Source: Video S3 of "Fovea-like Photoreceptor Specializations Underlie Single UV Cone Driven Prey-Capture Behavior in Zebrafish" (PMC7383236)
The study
The authors ask whether cones of one type, the UV cones, differ between regions of the larval zebrafish eye, using anatomy, two-photon imaging in the live eye, transcriptomics and modelling.

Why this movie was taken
It is part of the basic description of UV-cone light responses. Live 7-8 days post-fertilization larvae, immobilised in agarose, express the synaptically tagged calcium sensor SyGCaMP6f (grey, brighter when calcium rises) in the pedicles (synaptic terminals) of all UV cones. Top strip: pedicles in the strike zone (SZ, area temporalis, which views the upper frontal visual field). Bottom strip: pedicles in the dorsal eye (D). Bright and dark UV flashes of varying duration are given from a constant UV background; the magenta bar at the right marks their timing. Average of 5 repeats, cropped and aligned; imaged at 62.5 Hz, clock in seconds, about 27 s in total. Scale bar 5 µm. The words "Light/Dark contrasts" at the start are an overlay.

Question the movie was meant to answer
Does calcium in UV-cone pedicles change with bright and dark flashes of different durations, and how do the two eye regions compare?

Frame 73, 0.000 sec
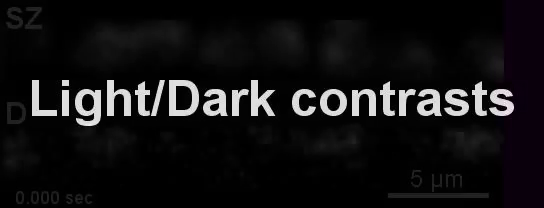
UV cones turn ultraviolet light into a graded voltage that sets calcium, and so glutamate release, at the pedicle, where ribbon synapses contact bipolar and horizontal cells. From other work on vertebrate cones, cGMP-gated channels in the outer segment stay open in darkness and hold the cone depolarised, so L-type calcium channels in the pedicle keep admitting calcium. Light activates the UV opsin, cGMP falls, the channels close, the cone hyperpolarises and pedicle calcium drops; dimming reverses this. SyGCaMP6f should therefore dim to bright flashes and brighten to dark ones. A steady UV background should hold calcium at an intermediate level, leaving it free to move both ways. How far it can move each way will depend on that standing level, on adaptation and on horizontal-cell feedback, any of which could differ between strike zone and dorsal eye. Varying flash duration tests whether responses track, saturate or adapt.

At time zero, both regions show several separate pedicles with faint SyGCaMP6f signal, presumably the cones' standing calcium under background light. The title overlay darkens the whole frame, so this faintness does not mean low calcium, and resting levels cannot yet be compared between regions. No response can be judged from one frame.

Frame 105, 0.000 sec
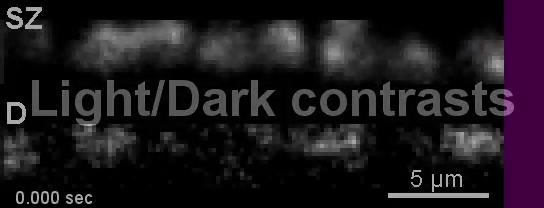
The cones have not responded yet. The clock is still at 0.000 sec, and the SyGCaMP6f signal rises in step with the labels and scale bar as the title fades, so the brightening is not calcium entry. The stimulus bar brightens with the same fade, so it does not mark a flash; it probably shows the constant UV background.

The clearer view suggests that pedicles in both regions hold some calcium under this background, as expected if their calcium channels are not fully shut, although SyGCaMP6f may also glow faintly at low calcium. Strike-zone pedicles give a smooth, nearly continuous signal, whereas dorsal pedicles look patchier and grainier, with wider dim gaps. That graininess probably means fewer photons per pixel, from lower resting calcium, less indicator or different recording or display settings. One still moment cannot separate these; the flashes will test how far calcium can move from baseline.

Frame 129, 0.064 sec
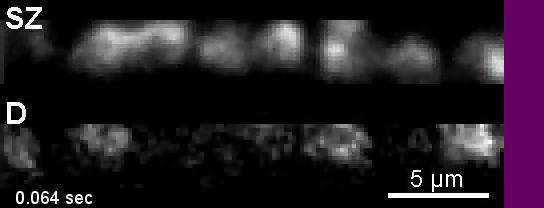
The cones are still at baseline. The stimulus bar holds one level once the title has gone, so only the constant UV background is on, which supports the earlier reading. The same pedicles remain lit in both regions, with no shared rise or fall clear of the flicker. Calcium entry and removal are probably near balance, which would keep glutamate release steady. However, only 64 ms of recording, about four imaging frames, has passed, and GCaMP6f would probably smooth over a faster change.

Strike-zone pedicles keep almost the same bright and dim parts. Within dorsal pedicles the bright specks rearrange while the terminals stay in place. That is more likely photon noise than calcium hotspots at ribbons, which should recur at fixed sites. With the fade over, both regions show clear baseline signal, but without knowing indicator amount or display scaling, brightness cannot rank their resting calcium.

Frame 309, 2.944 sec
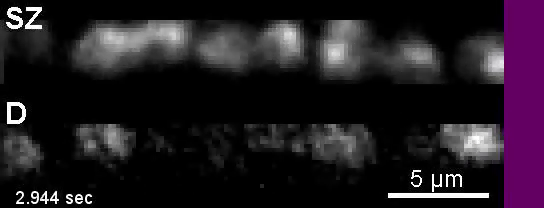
The UV cones hold a steady baseline for almost three seconds, as expected if they have already adapted to the constant background. The stimulus bar shows no flash in this interval, and no lasting rise or fall in SyGCaMP6f is shared by the pedicles of either region. This is long enough for GCaMP6f to reveal a slow drift, so it strengthens the earlier reading: calcium entry through partly open channels is probably balanced by removal, mainly by pumps in the pedicle membrane, and tonic glutamate release should be steady.

Strike-zone pedicles keep their bright spots in the same places, which may reflect where the synaptically tagged sensor is concentrated. The dorsal pedicle nearest the stimulus bar dims and brightens, but its dorsal neighbours do not follow and its specks keep rearranging, so noise remains likelier than a calcium event. Averaging five repeats would also dilute spontaneous events not locked to the stimulus. Both regions now have a baseline against which flashes can be judged.

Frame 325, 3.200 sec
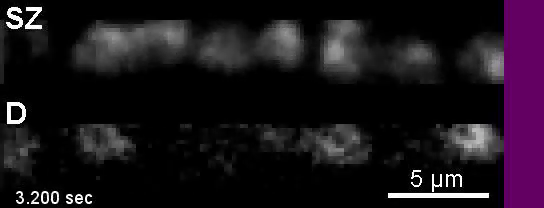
The UV cones in both regions respond to their first bright flash, and their pedicle calcium falls. The flash lasts roughly 0.13-0.25 s. SyGCaMP6f is still at baseline just after onset, starts to fall within about 70 ms, and by 3.200 sec, when the bar is already back at background, strike-zone pedicles have dimmed together by about a third and are still falling. This sign fits light closing cGMP-gated channels, hyperpolarising the cone and shutting L-type channels, so that pumps remove calcium faster than it enters; glutamate release probably falls too. It also confirms that the background had left some calcium to lose.

The lag and the low signal after the flash probably combine the slow steps of phototransduction, calcium clearance and GCaMP6f's own slow unbinding. The remaining glow may be calcium or the sensor's floor.

Dorsal pedicles dim too. Speckle hides the change within any one terminal, and the one nearest the bar keeps a bright patch, but all four clear terminals lose 20-40% of their signal, well outside their resting flicker. The onset matches the strike zone's, so the cones of both regions see the same flash and answer with the same sign.

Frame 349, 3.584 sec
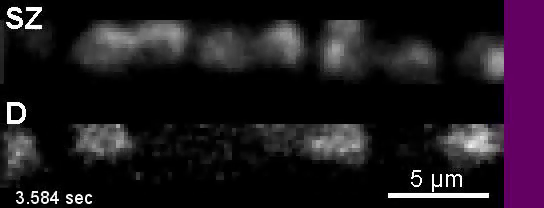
The UV cones pass their calcium minimum and recover, although UV is already back at background, and the dorsal cones do so much faster. Strike-zone pedicles dim until about 3.26-3.33 s, when they have lost some 44% of their signal, and have regained only about half of that by 3.584 s. The continued fall probably reflects outlasting phototransduction plus slow calcium clearance and sensor unbinding. Recovery fits what is known of cones: opsin and phosphodiesterase shut off, guanylate cyclase restores cGMP, cGMP-gated channels reopen and the cone depolarises. L-type channels in the pedicle would then readmit calcium, and glutamate release should rise again.

Dorsal pedicles reach their own minimum at about 3.26 s, down by roughly 35%, and are back at baseline by 3.46 s. Most then rise slightly above it, so calcium entry may briefly exceed its resting rate. The fraction recovered does not depend on how brightly each strip is displayed, so the difference in speed is real in these recordings. In other work, strike-zone UV cones have enlarged outer segments and slowed kinetics, tied to molecular tuning of phototransduction (PMC7416113), which could stretch their recovery here; the slightly larger dip may also contribute.

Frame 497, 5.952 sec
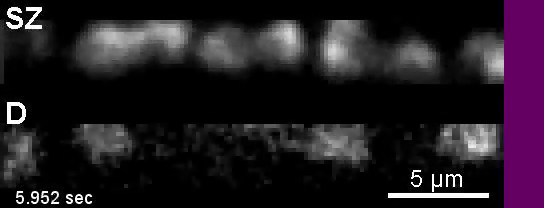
The UV cones finish recovering from the bright flash, the strike-zone cones last. Strike-zone pedicles brighten steeply to about 4.0 s and then creep up until about 4.5 s, after which they hold level to 5.952 s, some 4% below where they began. Their calcium therefore takes well over a second to return after a flash of at most a quarter-second. This slow tail probably combines gradual reopening of cGMP-gated channels, refilling through L-type channels and rebinding by the sensor. The plateau suggests that entry and pumping are balanced again, so tonic glutamate release has probably resumed.

Dorsal pedicles had already refilled. Together they stay about 8-11% above their original level until roughly 3.8 s, led by three of the four, then ease back to only a few per cent above it. That could be a small rebound as the cones depolarise past baseline, for instance because phototransduction or horizontal-cell feedback is still adjusted to the flash, though it only modestly exceeds the noise. The strike zone shows no such overshoot. No further flash or shared calcium change is evident, leaving both regions settled before the next stimulus.

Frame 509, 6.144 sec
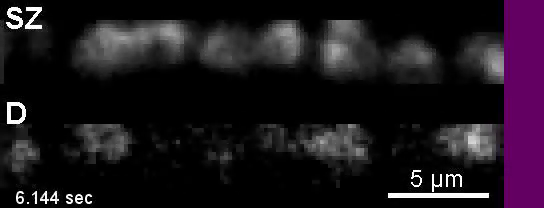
The UV cones of both regions are responding to a second bright flash, and their pedicle calcium has begun to fall again from the recovered baseline. The flash starts after 5.952 s and ends by 6.144 s, so it lasts about 0.06-0.19 s and is probably shorter than the first. Strike-zone pedicles stay at baseline at 6.016 s, begin to dim around 6.080 s and are down by about a fifth, all together, at 6.144 s. This early fall repeats the first response, so recovery had restored calcium that light could again remove, presumably by hyperpolarising the cone and closing L-type channels.

The drop is still modest as the flash ends. If the first response is a guide, phototransduction, calcium clearance and sensor unbinding will probably carry it lower.

Dorsal pedicles fall too: all four clear terminals are 13-33% dimmer at 6.144 s, the one farthest from the bar most. A drop shared by terminals whose resting flicker is largely independent is a response rather than noise, and its timing matches the strike zone's at this sampling.

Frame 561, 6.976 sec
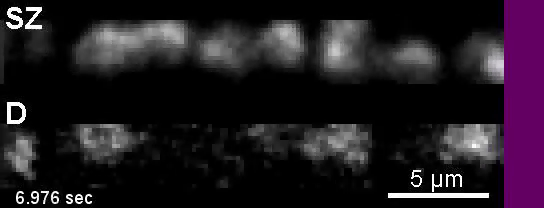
The UV cones pass the minimum of their second bright-flash response and recover, with UV back at background throughout, and the dorsal cones again recover first. Strike-zone pedicles reach their lowest level at about 6.21-6.27 s, down some 30%, have regained half of it by about 6.6 s, and are within about 4% of the pre-flash level by 6.976 s. The continued fall after the flash bears out the lag predicted earlier. Recovery again fits cGMP-gated channels reopening, the cone depolarising and L-type channels refilling the pedicle, which probably restores glutamate release.

This dip is shallower than the first, which lost about 44%. A shorter flash, delivering fewer photons and so a smaller fall in cGMP, would explain that; lingering adaptation is an alternative.

Dorsal pedicles also drop by about 30%, lowest at 6.21 s, but have regained half by 6.27 s and are at baseline by about 6.4 s, with a slight overshoot afterwards. Only the one farthest from the bar lags. Because the two regions lost a similar fraction this time, dip size alone is a poor explanation for the slower strike-zone recovery. Slower shut-off of phototransduction, or slower calcium handling and sensor buffering in the pedicle, fits better.

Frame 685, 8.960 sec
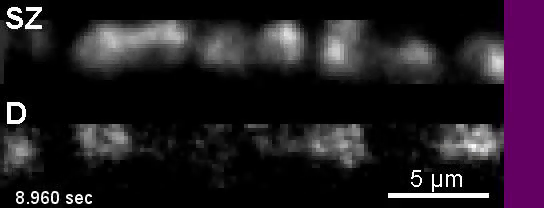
The UV cones settle back at their background level and stay there. Strike-zone pedicles regain the last few per cent of SyGCaMP6f signal between 6.976 s and about 7.5 s, then hold nearly level to 8.960 s, so recovery from the second flash took more than a second even though most of it came early. The first response needed until about 4.5 s, roughly a second and a half after its flash began. Both share a fast early refill and a slow tail, the second response being smaller and somewhat quicker to reverse.

The bar stays at background, and no strike-zone dip suggests a missed brief flash. Two flashes have left no lasting loss of strike-zone calcium beyond a couple of per cent, so entry through L-type channels and pumping have probably rebalanced and tonic glutamate release resumed.

Dorsal pedicles also hold their average level, which they had reached well before. Their specks rearrange, and the pedicle farthest from the bar fluctuates alone, as expected of photon noise; neither that flicker nor any neighbour's forms a shared calcium change.

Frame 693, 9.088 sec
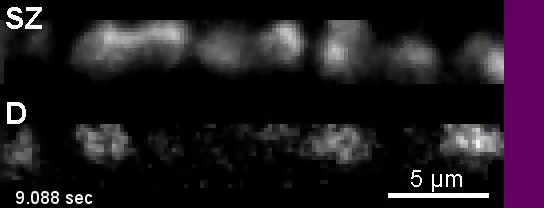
The UV cones have just received a third bright flash, and their pedicle calcium is starting to fall. UV is at background at 8.960 s, raised at 9.024 s and back by 9.088 s, so the flash lasts less than 0.13 s. That makes it shorter than the first and probably than the second, which would fit a series of shortening flashes.

Strike-zone pedicles stay at baseline during the flash. By 9.088 s all of them, including the large fused-looking pair, are 5-10% dimmer, several times their resting flicker taken together, so this is the start of a real response. Such a lag matches the earlier responses: phototransduction must first close cGMP-gated channels, then calcium must be cleared and leave the sensor.

Dorsal pedicles dim slightly on average, the one farthest from the bar most and the one nearest it hardly at all; this is suggestive but close to their noise. With fewer photons absorbed, the full dip should be smaller than the first, and the next few hundred milliseconds will test that.

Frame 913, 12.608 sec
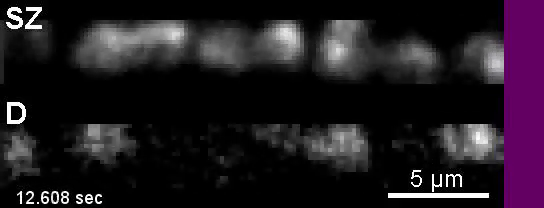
The UV cones of both regions give progressively smaller calcium dips as the bright flashes shorten. After the third flash, strike-zone pedicles lose about 18% of their signal, lowest at 9.15-9.22 s, regain half of it by about 9.5 s and the rest only by about 10.2 s. Dorsal pedicles dip by a similar fraction at 9.15 s and are back at baseline by about 9.3 s. Fewer absorbed photons should close fewer cGMP-gated channels, so the smaller strike-zone dip than the 44% and 30% before it fits a response graded with flash duration. Recovery stays slower in the strike zone even for this small dip, so the slow phase is not simply the cost of a large calcium loss.

A further dip follows about 3 s later, in rhythm. All strike-zone pedicles dim by an average of 8%, lowest near 12.2 s and largely recovered by 12.6 s, while dorsal pedicles dip by about 13-16% for only 0.1-0.2 s around 12.1 s. The bar never visibly leaves background, but calcium falling together in two separately recorded regions at the expected moment implies a fourth bright flash, too brief to show between moments about 64 ms apart. Even so short a flash probably interrupts L-type entry, and with it some glutamate release. No dark flash has been seen yet.

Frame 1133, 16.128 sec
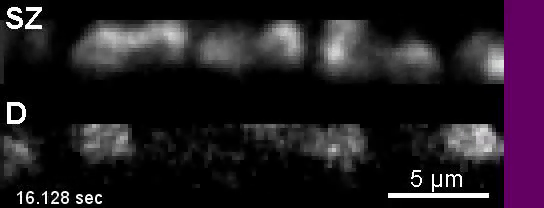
The UV cones spend most of this interval at their background state, with one small, brief calcium rise in the dorsal eye. Strike-zone pedicles regain the last couple of per cent after the fourth dip by about 12.9 s, then keep the same SyGCaMP6f level and the same bright spots to 16.128 s. They show no delayed rebound or slow drift, which suggests that channel entry and pumping are still balanced and that glutamate release is probably tonic.

Near 15.1 s, when the roughly 3 s rhythm would place another stimulus, all four clear dorsal pedicles brighten together, by 13% on average at the peak, and return within about 0.2 s. This is above their shared resting fluctuation of at most 6-7%, though single terminals barely clear their own flicker. Strike-zone pedicles change by no more than about 2%, within their noise. A rise is the sign expected of a dark flash, in which cGMP-gated channels reopen and L-type channels admit more calcium. The bar shows no dimming, so such a flash would have to be very brief and is inferred only from its timing and sign. It would mark a switch from bright to dark steps, with the dorsal cones answering first.

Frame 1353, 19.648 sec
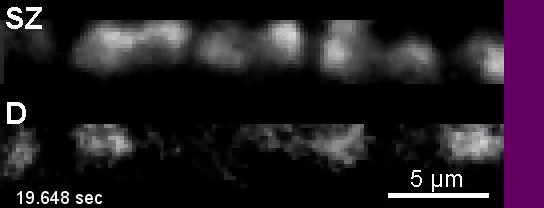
The UV cones of both regions show a small, brief calcium rise near 18.1 s, the first that the strike zone shares. Dorsal pedicles brighten together by about 20% at 18.11 s and are back at baseline by about 18.25 s. Strike-zone pedicles rise by an average of 5-7%, peaking around 18.18 s and fading over more than half a second; the gain is small and uneven between terminals, but well above the region's usual fluctuation of 2%. The bar never leaves background at any moment sampled, yet the moment fits the 3 s rhythm and the sign fits darkness, so a very short dark flash is the likely cause. Reopened cGMP-gated channels would depolarise the cones and let L-type channels admit extra calcium, probably adding a little glutamate release. Strike-zone cones therefore have some room to rise, though less, relative to baseline, than dorsal ones, and they again take longer to settle.

One strike-zone pedicle also brightens slowly on its own from about 16.7 to 17.7 s, before this rise. Its neighbours do not follow, so this is local, perhaps a spontaneous change or a slight shift of the terminal in the imaging plane. Outside these changes both regions hold their level, which argues against slow adaptation to the background or marked sensor bleaching.

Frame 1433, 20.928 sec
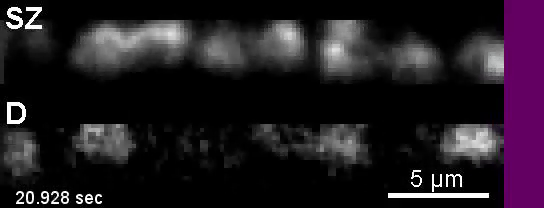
The UV cones stay at their background calcium level for another 1.3 s. Strike-zone pedicles keep the same SyGCaMP6f level to within about 2%, and UV is at background at every moment sampled. The small rise near 18.1 s has left no trace in either region, so calcium entry and pumping are balanced again and glutamate release is probably back to its tonic rate. This is the ordinary gap between stimuli spaced about 3 s apart, so the next would be due near 21 s.

The dorsal pedicle nearest the bar gains a bright patch around 19.84-20.10 s that shifts and fades, but its neighbours do not brighten with it. When UV changes, all the cones of a region should move together, because the same light step reaches all their outer segments, so this lone flicker is probably noise. The dorsal cones remain close to their resting level, with room to rise if UV is withdrawn for longer.

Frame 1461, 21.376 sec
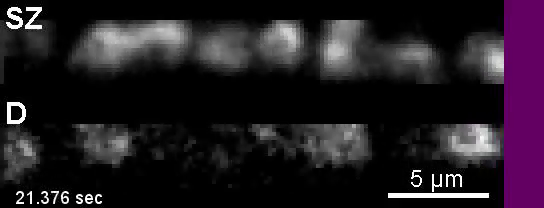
The dorsal UV cones answer a visible dark flash with a brief calcium rise, and the strike-zone cones rise only slightly. UV is off at 20.992 and 21.056 s and back by 21.120 s, so darkness lasts about 0.06-0.19 s. By 21.12-21.18 s all four clear dorsal pedicles brighten, by 30-50%, the pair nearer the bar most; the signal is still raised at 21.248 s and has largely faded by 21.376 s. The timing and shared rise fit reduced phototransduction letting cGMP-gated channels reopen, depolarising the cones and admitting calcium through L-type channels, probably with a pulse of glutamate release. The rise is about twice that near 18.1 s, as a longer dark period would produce.

Strike-zone pedicles gain about 5% on average, peaking at the same time and fading slightly later. The change is easily missed by eye and not clear in every terminal, but it exceeds the region's resting fluctuation. The sign is thus the same in both regions and only the size differs. Having lost a large share of calcium to bright flashes, strike-zone cones may already sit high in their calcium range, with little room to rise; slower phototransduction, sensor saturation or stronger horizontal-cell feedback could also limit them. The calcium signal alone cannot separate these.

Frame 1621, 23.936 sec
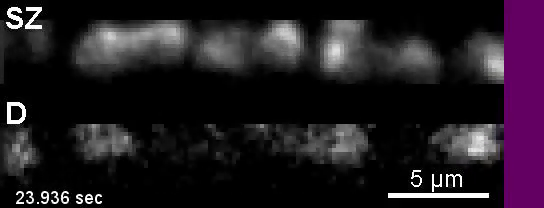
The UV cones settle back to their background state after the dark flash. UV stays at background at every moment sampled, and dorsal pedicles show no further shared rise or fall over 2.5 s. The dorsal pedicle nearest the bar is the last to fade, but it too is at baseline by about 21.5 s and only flickers afterwards, so it has no long calcium tail. The dorsal rise was therefore brief, probably because returning UV closed cGMP-gated channels again, repolarising the cones and letting pumps clear the extra calcium.

Strike-zone pedicles lose the last of their small rise by about 21.5-21.6 s and then keep their level, drifting down by only a couple of per cent before 23.9 s. They show neither a delayed larger rise nor a clear undershoot. This makes merely slower phototransduction a less likely reason for their weak response, since a slow response should have kept growing after a brief one had ended; a limited upward range or feedback remains plausible. With both regions at baseline, glutamate release is probably tonic again, and the rhythm puts the next stimulus near 24 s.

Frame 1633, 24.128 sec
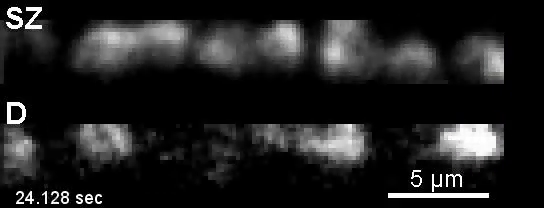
The dorsal UV cones raise their pedicle calcium again in a second visible dark flash, about 3 s after the previous one. UV is off by 24.000 s and still off at 24.128 s. Dorsal pedicles are near baseline at 24.000 s, begin to rise by 24.064 s, and by 24.128 s the one nearest the bar and its neighbour are nearly 80% brighter. The two terminals farther away are up by almost 40%. All therefore respond, but the size or speed of the rise varies between cones, and the brightest pedicle now saturates the display.

The rise lags darkness by roughly 0.1 s, which fits phototransduction winding down, cGMP-gated channels reopening and L-type channels admitting calcium into the pedicle, probably with more glutamate release.

Strike-zone pedicles are only starting to change: every one is 2-9% brighter at 24.128 s, about 4% on average. That is at the edge of what one moment can show, but it is shared. A high standing calcium level with little room to rise remains plausible, and darkness has not ended, so a larger rise is still possible.

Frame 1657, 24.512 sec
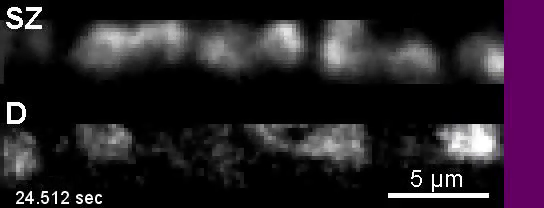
The UV cones of both regions carry their dark response to a peak and then lose most of the added calcium once UV returns. UV stays off to at least 24.192 s and is back by 24.256 s, so darkness lasted about 0.19-0.32 s. Dorsal pedicles roughly double or more, to a maximum around 24.19-24.26 s, and the region's mean rises about 120%, a minimum because the brightest terminal saturates the display. They have lost half of the gain by about 24.4-24.5 s, and the far pair is back near baseline by 24.512 s, while the pedicle nearest the bar remains bright. Returning light probably closes cGMP-gated channels and repolarises the cones; L-type entry falls and pumps clear calcium, so the extra glutamate release should end too. Sensor unbinding probably slows the visible decay.

Strike-zone pedicles also rise, every one of them by about 12-22% and by 15% on average, peaking at 24.26-24.32 s and half gone by 24.51 s. Their response is thus small rather than absent, and no slower to peak than the dorsal one, which argues against simple delay and leaves limited upward range, sensor saturation or feedback plausible. In other recordings, strike-zone UV cones have an elevated calcium baseline and strong horizontal-cell feedback (PMC8318593).

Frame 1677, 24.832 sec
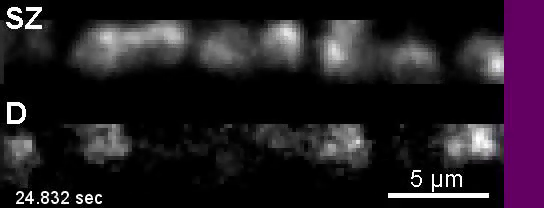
The UV cones clear the last of the calcium they gained in darkness, and one dorsal cone does so more slowly than the rest. The dorsal pedicle nearest the bar, still about 50% above baseline at 24.512 s, loses its bright core step by step and is only about 10% up by 24.832 s, some 0.6 s after UV returned. Its neighbour falls from about 30% to less than 10% above baseline in the same time, and the two far terminals had already finished. This cone also faded last after the dark flash near 21 s, by a smaller margin, so the slowness may belong to the cell. With light back, its L-type channels have probably closed to their background level; a larger calcium load, slower pumping or more indicator buffering the calcium could each stretch the decay. Display saturation hides the true peak, so these cannot be separated.

Strike-zone pedicles are finishing a small decay of their own, from about 7% to 3% above baseline, with neither a late rise nor an undershoot. Their calcium too is returning to the level set by the UV background.

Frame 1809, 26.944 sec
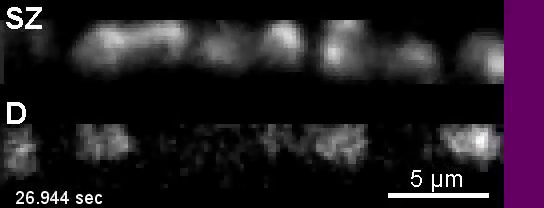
The UV cones end the recording back at their background state, with calcium entry and pumping probably balanced again. UV stays at background at every sampled moment to 26.944 s. Strike-zone pedicles lose the last few per cent of their dark rise by about 25.2 s, and the dorsal pedicle nearest the bar flickers around its usual level from about 24.9 s; after that neither region shows a shared rise or fall.

Across the movie both regions moved both ways, in opposite proportion. Strike-zone cones lost up to 44% of their signal to light and gained at most 15% in darkness; dorsal cones lost up to 35% and gained at least 120%. Dips shrank as bright flashes shortened and rises grew as dark ones lengthened, so both track duration over this range. Strike-zone recovery from light was also several times slower. A higher standing calcium level in strike-zone cones, probably from more open L-type channels, would explain the asymmetry: more calcium to lose, less room to gain. Sensor saturation or horizontal-cell feedback remain alternatives. In behaviour, the strike-zone bias would suit bright prey and the dorsal bias dark silhouettes, as other work proposes (PMC8318593).

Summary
UV cones convert light into graded voltage that sets pedicle calcium and so, presumably, glutamate release. From other work on cones, UV closes cGMP-gated channels, hyperpolarises the cell and shuts L-type calcium channels; darkness does the opposite. Under constant UV, both regions held steady SyGCaMP6f signal for almost 3 s. Stimuli then came about every 3 s. Four bright flashes, near 3, 6, 9 and 12 s (the last inferred from its response), lowered calcium in both regions by shrinking amounts: about 44, 30, 18 and 8% in the strike zone and 35, 30, 19 and 15% in the dorsal eye. Strike-zone pedicles needed about a second or more to recover from the first three, dorsal pedicles only a few tenths. Dark flashes near 21 and 24 s raised calcium in both regions, by about 44 and at least 120% dorsally but only 5 and 15% in the strike zone. Smaller rises near 15 s (dorsal only, tentative) and 18 s (both regions) probably followed briefer dark flashes. Both regions ended near baseline.

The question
Calcium in UV-cone pedicles does change with flash sign and duration, in both regions. It falls to bright flashes (lowest at 3.26-3.33, 6.21-6.27 and 9.15-9.22 s) and rises to dark ones (highest at 21.12-21.18 and 24.19-24.32 s). Dips shrink as bright flashes shorten and rises grow as dark ones lengthen, with no sign of saturation except in the display, although exact durations are known only to within the sampling and the briefest flashes were inferred from timing and sign. The regions differ in polarity and speed. For flashes of roughly similar length, the strike zone's largest dip is about three times its largest rise, whereas the dorsal rise is more than three times the dorsal dip. That comparison is made within each strip, so it does not depend on how brightly the two were displayed. Ranking resting calcium or absolute response size between the regions would need that scaling.

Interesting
Strike-zone pedicles lost much calcium to light but gained little in darkness, and dorsal pedicles did the reverse. High standing calcium with little room to rise could explain this; sensor saturation or horizontal-cell feedback could too. Other recordings report an elevated calcium baseline and strong horizontal-cell feedback in these strike-zone cones (PMC8318593). The asymmetry is secure here, its cause is not. Calibrated or lower-affinity calcium sensors, voltage recordings and feedback block would separate these.

Strike-zone recovery from light was slower even when the two regions lost the same 30%: after the second flash, half the loss was regained by about 6.59 s in the strike zone and 6.27 s dorsally. Dip size therefore cannot explain it. Enlarged outer segments and slowed phototransduction in the strike zone, reported elsewhere (PMC7416113), are a likely cause; pedicle calcium handling or sensor buffering is an alternative. Outer-segment current recordings with matched flashes would test it. Slow recovery could help sum light from small, bright prey.

One dorsal pedicle cleared its calcium more slowly than its neighbours after the last dark flash (24.5-24.8 s) and faded last after the one before. Neighbouring cones may differ in calcium load or pumping, or this one may carry more buffering indicator. Confidence is moderate, limited by display saturation; single-trial imaging with a co-expressed reference fluorophore would help.

